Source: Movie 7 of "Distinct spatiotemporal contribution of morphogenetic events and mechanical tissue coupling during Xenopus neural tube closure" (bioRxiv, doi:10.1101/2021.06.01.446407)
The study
The authors film living Xenopus laevis embryos during neurulation, when the flat neural plate on the dorsal side becomes the neural tube. They ask where and when two cell behaviours act in the plate: convergent extension (cells exchange neighbours, so tissue narrows and lengthens) and apical constriction (cells shrink their outer surface). They also study the surrounding surface ectoderm.

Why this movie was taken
It is the first of three example recordings of neural tube closure, with no knockdown or drug mentioned. The top panel shows the caudal neural plate and the bottom panel the rostral neural plate, as 3D-rendered confocal time lapse (10x objective). The signal, shown in cyan, is described in the text as a membrane-targeted fluorescent marker; the exact construct is not stated for this movie. Embryos were generally imaged from about stage 12.5-13. Frames are 3 min apart; about 130 frames, so roughly 6.5 h if every frame is one time point. No clock or scale bar is seen in the first and last frames.

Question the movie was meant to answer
How do tissue shape, tissue position and cell surface size change over time in the caudal and rostral neural plate?

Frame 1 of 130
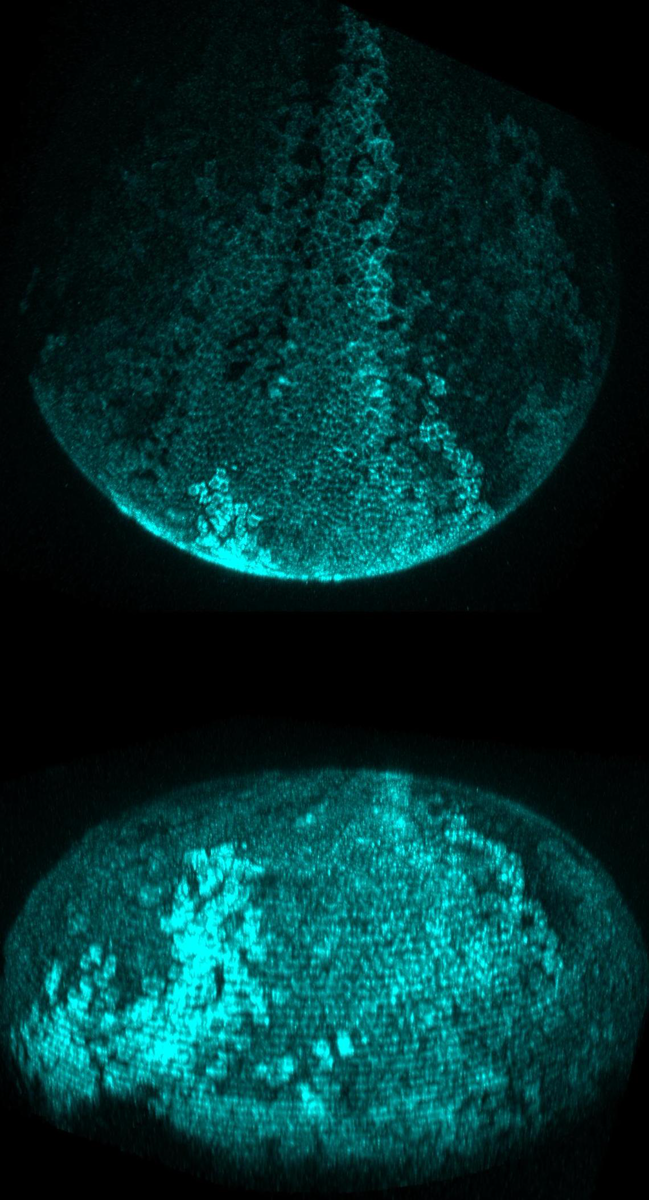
The tissue is the dorsal ectoderm of a neurulating Xenopus embryo, in which the neural plate must bend, fold and fuse into the tube that becomes brain and spinal cord, while surrounding surface ectoderm moves in to cover it. In Xenopus the plate has a superficial epithelium over deep cells; this surface rendering mainly shows the former. Two actomyosin-driven behaviours are known to shape it: polarized neighbour exchange, guided by planar cell polarity, narrows and lengthens the plate, while apical constriction, promoted by Shroom3, shrinks outer surfaces and helps bend the sheet. The recording asks how these are distributed between the future spinal cord and the future brain.

The plate is still open here, with no deep groove or apposed folds in either region. The membrane marker outlines closely packed polygonal cells in a caudal strip that broadens toward the head, whereas the rostral plate is a wide, gently curved sheet whose individual outlines are poorly resolved in this oblique view. Cells carry unequal amounts of marker, probably from mosaic inheritance of injected message, so brightness should not be read as cell fate. The strongly labelled clusters flanking the rostral plate, which appear to recur in both views, are useful landmarks for later convergence.

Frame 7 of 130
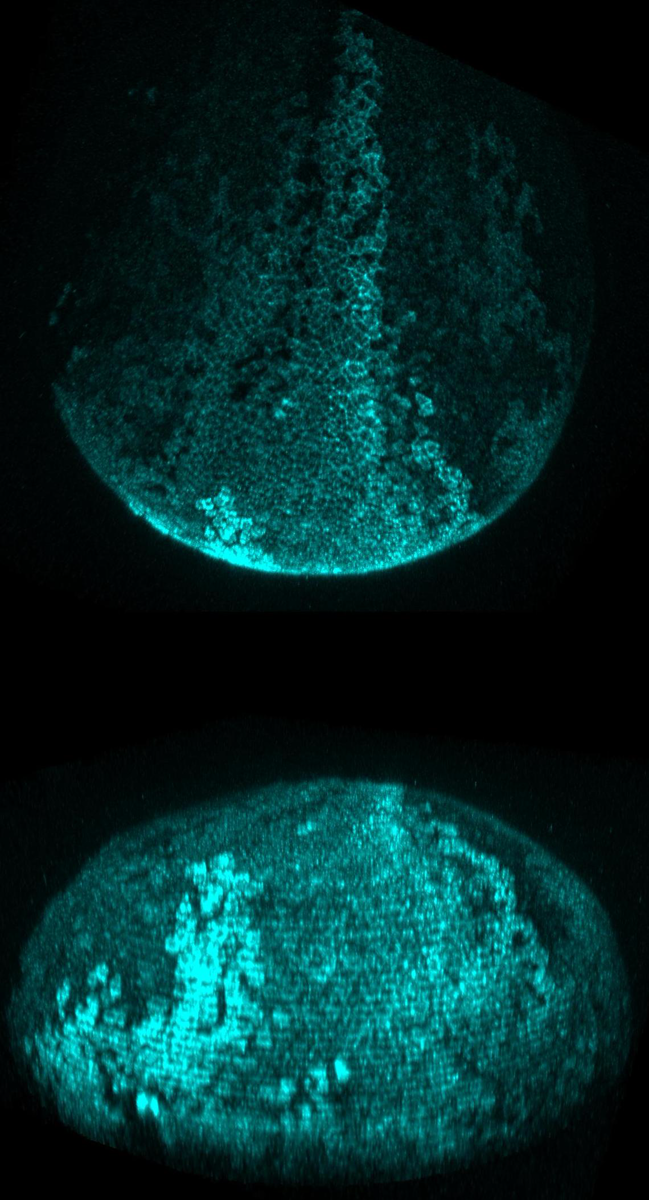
The neural plate is still flat and open, and the main event is a shift of the whole embryo rather than of the plate. Within the first 15 minutes everything in view, plate and surface ectoderm alike, moves headward in one burst that peaks after about 6 to 12 minutes and then fades. The embryo probably settles or rolls in its chamber. Neighbours stay together, so the sheet moves as a continuous epithelium.

The caudal plate looks about 10% narrower, but the flanking ectoderm and the visible embryo outline narrow by nearly as much, and the plate hardly lengthens. This narrowing therefore cannot be credited to convergent extension, which should narrow the plate relative to its surroundings and lengthen it. The rostral plate narrows by only a few percent.

Polarized neighbour exchange may already be running underneath, but no individual exchange can be followed here. Nor is there clear loss of apical area beyond this apparent shrinkage, so neither behaviour can yet be assigned a share.

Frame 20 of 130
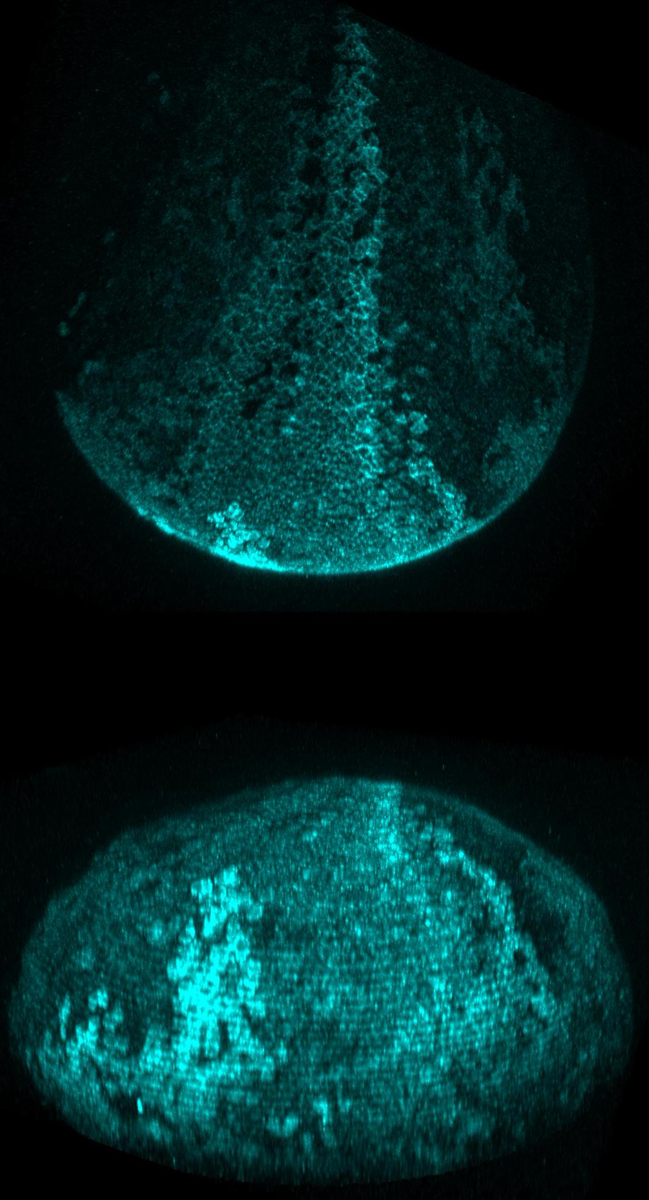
The caudal plate is now converging and extending, while the rostral plate mostly shifts headward without narrowing. Over about 39 minutes caudal plate tissue narrows by about 10% and lengthens by about 9%, so its surface area stays almost unchanged. Ectoderm on both sides moves medially, and opposite movements argue against simple sideways drift. Narrowing matched by lengthening at constant area is what polarized neighbour exchange predicts, although no single exchange is followed here. In other Xenopus experiments the medial movement of surface ectoderm is passive and driven by remodelling of the plate (PMC9868421), so the flanks probably follow.

The labelled clusters flanking the rostral plate and the cells anterior to it move farther over the head end, yet the gap between the clusters hardly changes. Caudal tissue at the rear barely moves while tissue nearer the head advances, so the plate is stretching along its axis and not only tilting.

The plate stays open and ungrooved. No region shows apical shrinkage, and rostral cells are too poorly resolved to exclude modest constriction.

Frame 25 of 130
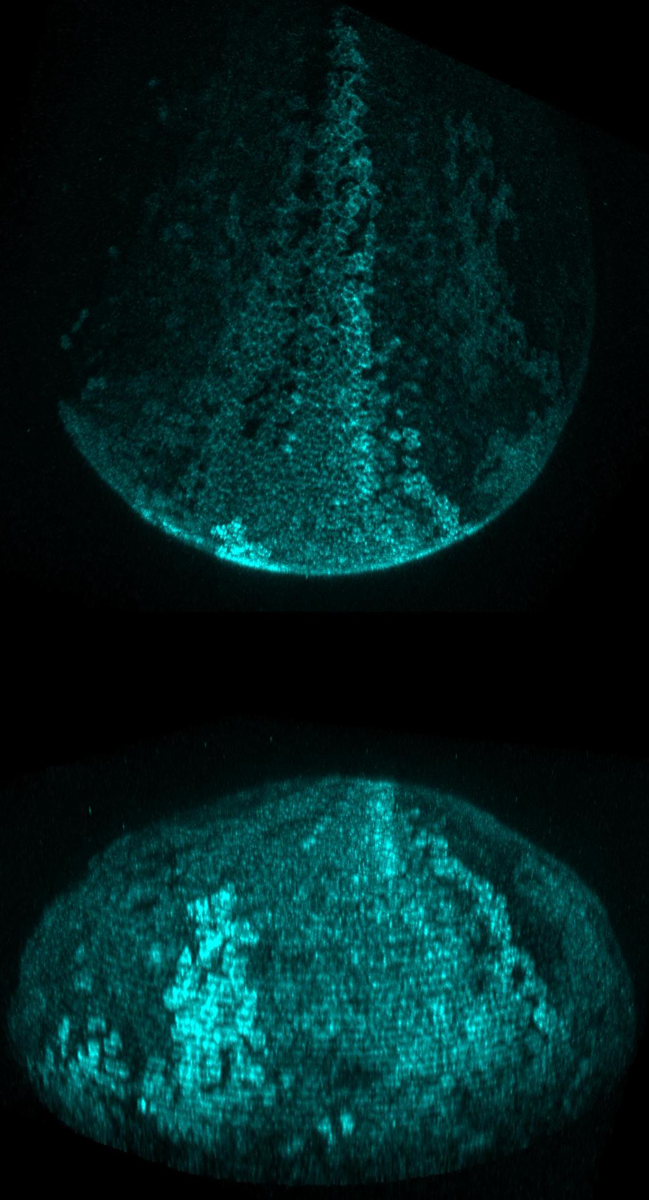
The caudal plate keeps converging over these 15 minutes, under a second whole-embryo shift. A headward burst begins at once, is shared by the plate and both flanks, and fades within about 12 minutes, so most of the extra headward movement is probably the embryo rolling or resettling rather than axial elongation. In the rostral view the flanking clusters slide farther over the head end with the gap between them unchanged, and neighbours within the clusters stay together.

Caudally, the midline strip and the labelled ectoderm on one flank shift together toward the other flank, which barely moves. That is sideways drift added to real convergence: plate tissue narrows by about 5%, no slower than before, while lengthening by only about 1%.

The plate remains open and ungrooved. Caudal cells keep distinct polygonal outlines without obvious loss of surface area. They look smaller toward the head, but this was already so at the previous frame and surface curvature exaggerates it, so it is not evidence of new apical constriction.

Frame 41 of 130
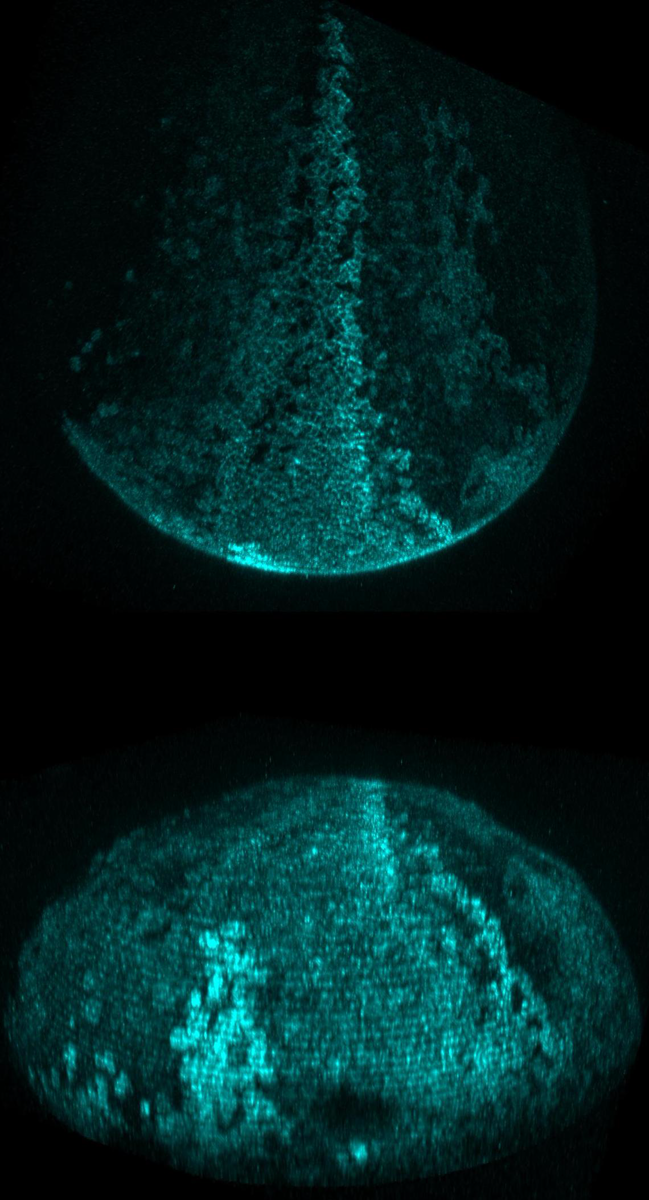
Convergent extension stands out more clearly in the caudal plate over these 48 minutes. Plate tissue narrows by about 12% and lengthens by about 7%. The labelled ectoderm on one flank moves medially farther than the midline strip shifts the same way, while the opposite edge of the labelled plate moves inward against that shift. Sideways drift alone cannot produce opposing movements. They fit gradual neighbour exchange in the plate, with the surrounding ectoderm following, although no single exchange can be followed.

The rostral plate still behaves differently. Its flanking clusters slide farther over the head end with only about 3% narrowing, and the midline strip extends forward behind them. Headward movement is small at the rear of the caudal plate and larger toward the head, which favours caudal elongation feeding tissue forward over a simple roll.

A dim area at the anterior midline darkens progressively. It may be a shallow depression, but sparsely labelled cells or signal loss on the steep surface would look similar. No closed groove is visible. Caudal cells are still readable as polygons, and tissue surface area falls only about 6%, so there is little sign of apical constriction yet.

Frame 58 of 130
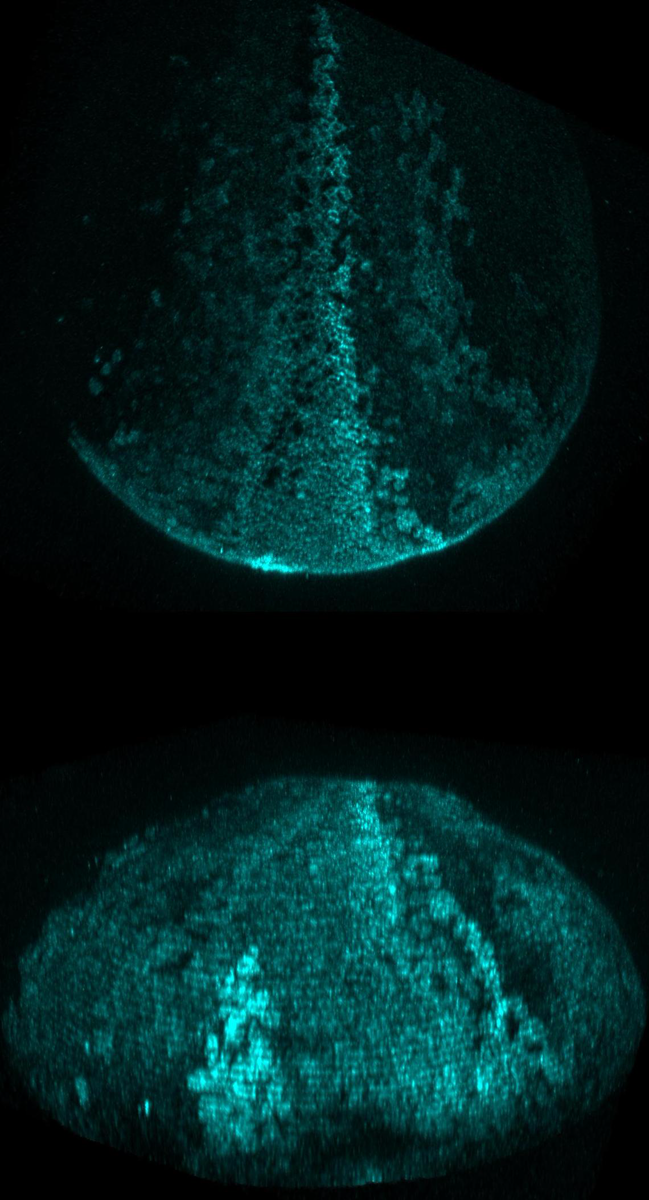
Convergence now involves both regions, so the rostral plate is no longer only sliding headward. Over about 51 minutes, the labelled clusters flanking the future brain move toward each other, narrowing the gap by just under 10%, the left-side cluster travelling farther. The shift is gradual, and cells within each cluster stay together. Caudally, plate tissue narrows by about 15% and lengthens by about 8%, and ectoderm on both flanks moves medially, which simple drift cannot explain.

The caudal change still fits neighbour exchange, with surface ectoderm following. The rostral change is of another kind: the plate narrows without lengthening, so its visible surface shrinks by about 12% after holding steady until now. Beginning apical constriction would do this, but so would tissue turning onto the steep head end. Rostral cell outlines cannot decide, because the fine mosaic there partly reflects the spacing of optical sections. The midline strip also reaches farther forward, consistent with continued elongation or embryo roll.

The dim anterior area has shifted headward and broadened into a transverse band. That fits the front border of the plate or shading on its steep slope better than the midline depression I suggested. The plate remains open, without apposed folds.

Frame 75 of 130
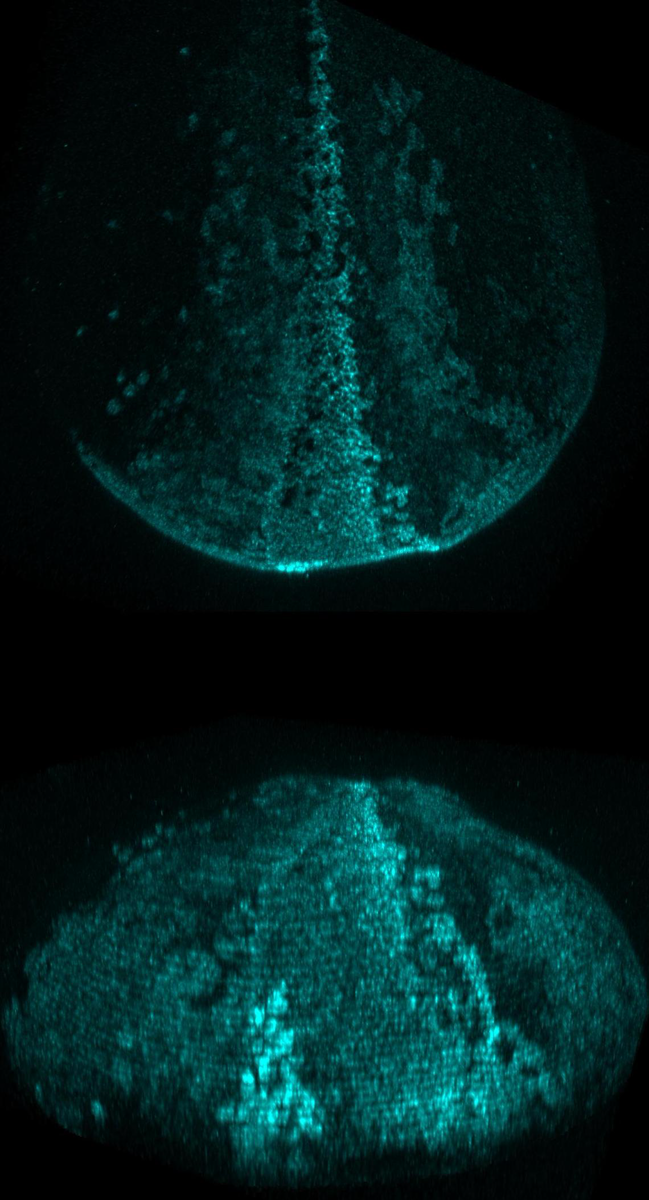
The plate is now converging more strongly in both regions, and the flanking ectoderm moves in with it. Caudally, labelled patches on both flanks close toward a midline strip that stays nearly in place, reducing the distance between them by roughly a fifth over about 51 minutes. Plate tissue itself narrows by about 18% while lengthening by about 7%, and the embryo outline does not narrow with it. Caudal cells stay roughly round in outline although the tissue has become much narrower and longer since the start. They must therefore have rearranged rather than simply stretched, even though no single exchange is followed. Caudal surface area also falls by about 13%, and outlines look finer, so apices may be starting to shrink.

Rostrally, the gap between the clusters shrinks by a little over 10%, steadily but asymmetrically: the left cluster moves medially while the right chain mostly slides headward. The plate's visible surface drops by about 20% with no lengthening, whereas the adjoining ectoderm does not shrink. This fits apical constriction inside the plate, although individual apices are not resolved and tilting adds to the loss.

The front contour flattens slightly beside the midline, perhaps as the plate begins to bend. No groove or apposed folds are clear.

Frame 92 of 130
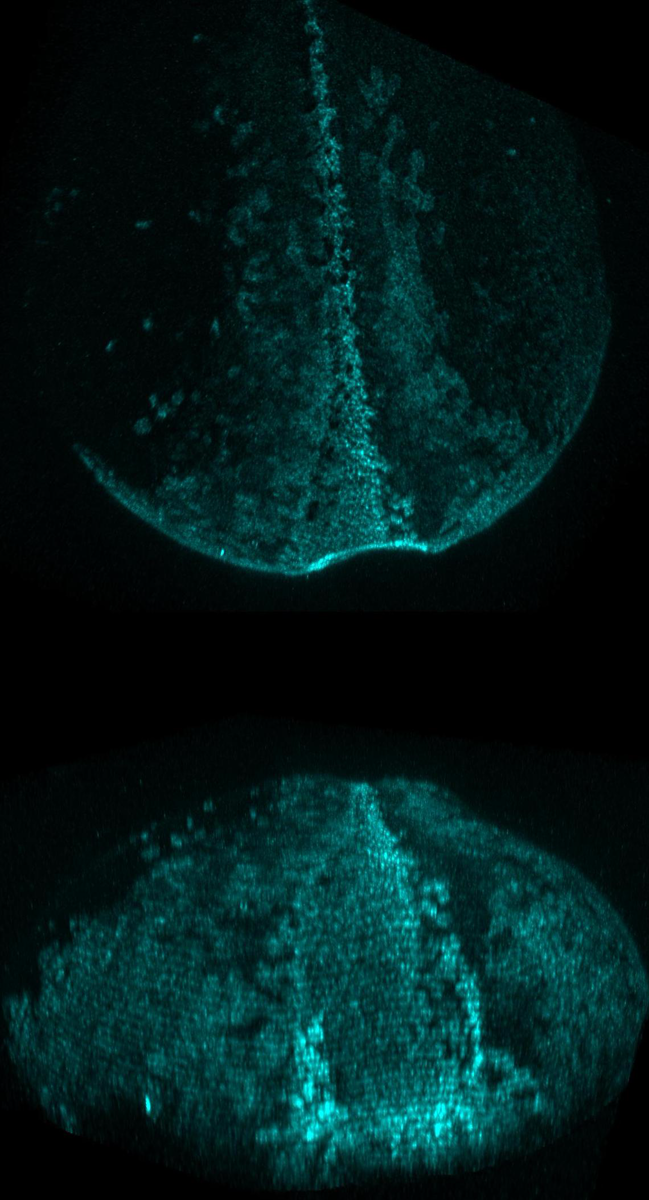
The rostral plate is now bending into a trough, which supports the earlier hint of flattening. Over about 51 minutes, the front contour seen from the caudal side goes from nearly flat to clearly concave between two raised shoulders, most visibly in the second half. These shoulders are probably the emerging neural folds.

The rostral plate also narrows by roughly 20%, faster than before and still asymmetrically: the left cluster moves medially and becomes slimmer, while the right chain shifts in only slightly. The left cluster may be compressed, or partly turning out of view as the plate edge steepens. The plate's visible surface falls by more than a quarter without lengthening. Bending with area loss makes apical constriction more likely, although no single apex is resolved and turning walls hide some surface.

The caudal plate changes its mode too. Its strip narrows by about 30% but hardly lengthens, so more than a quarter of its visible surface is lost while the flanking ectoderm keeps its area. Cell outlines in the strip look distinctly finer than two hours earlier. Convergent extension alone would lengthen the tissue, so apical constriction, helped by the strip sinking, now probably dominates here as well. The folds remain well apart.

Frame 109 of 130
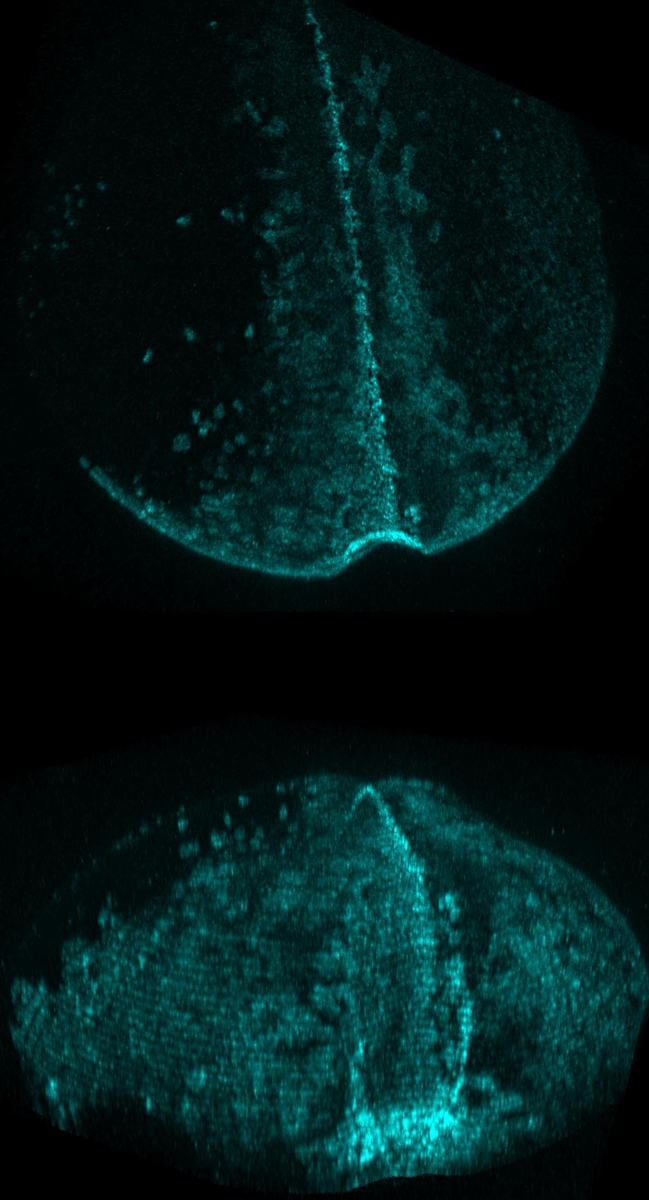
The rostral plate is rolling inward faster than before. Over about 51 minutes the distance between its bordering clusters falls by just under a third, steadily, and the front contour becomes a narrower, deeper notch between clear neural folds. The left cluster thins to a sliver while larger surface ectoderm cells advance behind it. It is probably turning down the fold's inner wall, as I suggested earlier, so part of the measured narrowing is plate hidden from view, and the oblique view may exaggerate the left-right asymmetry.

Deepening along with narrowing is what apical constriction should produce, though no single rostral apex can be followed shrinking.

Caudally, the midline strip thins to a near line, its wide headward end closing last. It loses about another 40% of its width with almost no lengthening, while the flanking ectoderm keeps its area. That is the pattern of apical constriction and infolding, not of continued intercalation. Isolated labelled ectoderm cells on the left flank travel medially faster than the strip drifts, so the epidermis follows the plate. Other work in Xenopus finds this movement passive, driven by the plate (PMC9868421), though deep ectoderm cells have also been proposed to pull (PMC5106510). The rostral folds have not met.

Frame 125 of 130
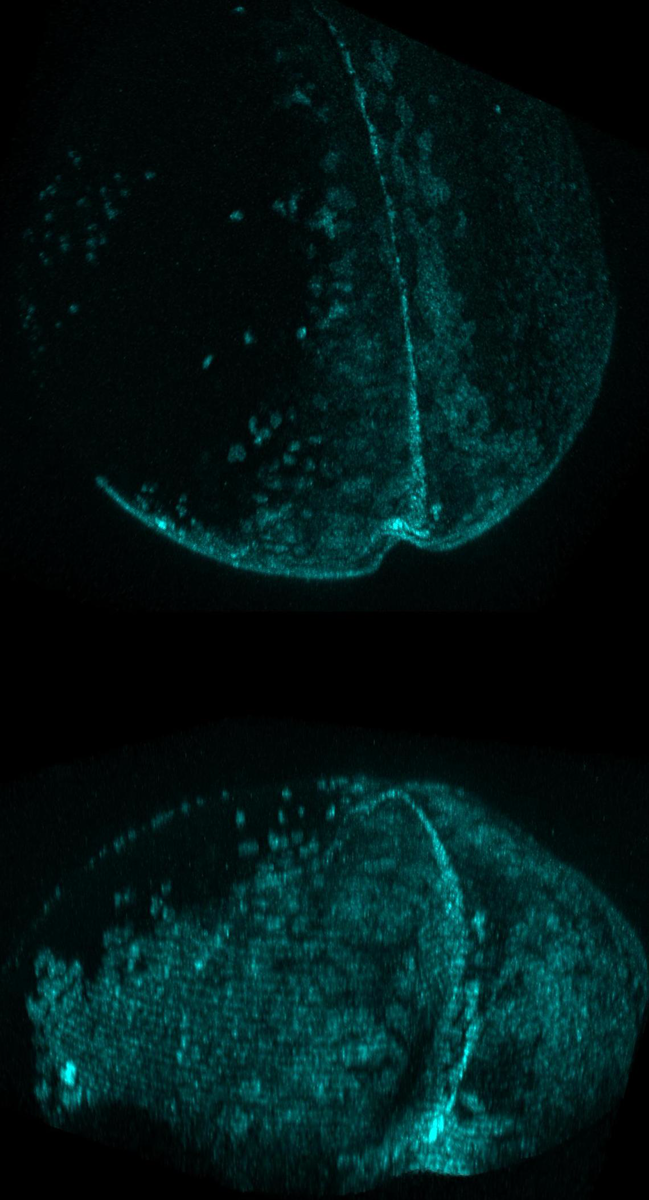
The neural folds are closing over the plate, and the rostral trough has become a narrow slit. Over about 48 minutes the left fold crosses most of the remaining gap. The labelled left plate border, by now a sliver, disappears partway through as larger surface ectoderm cells advance to the rim. This supports inward rolling of the plate edge. Exposed plate now shows mainly on the right wall, beside a dark cleft, and the frontal notch is clearly narrower. Apical constriction probably keeps rolling the walls inward while epidermis follows, but individual rostral apices remain unresolved.

Caudally, the midline strip becomes a thin seam, wider only near the head, so the folds are probably apposed; fusion cannot be judged.

The embryo also rolls: both flanks and the seam shift the same way, and new ectoderm cells enter view on the left. Only about a quarter of the left ectoderm's movement is gained on the seam, but the seam also closes on the slower right flank by a similar amount, so both sides still approach it. The tilting left fold exaggerates rostral closure, although the right border shifts much less, so real convergence remains.

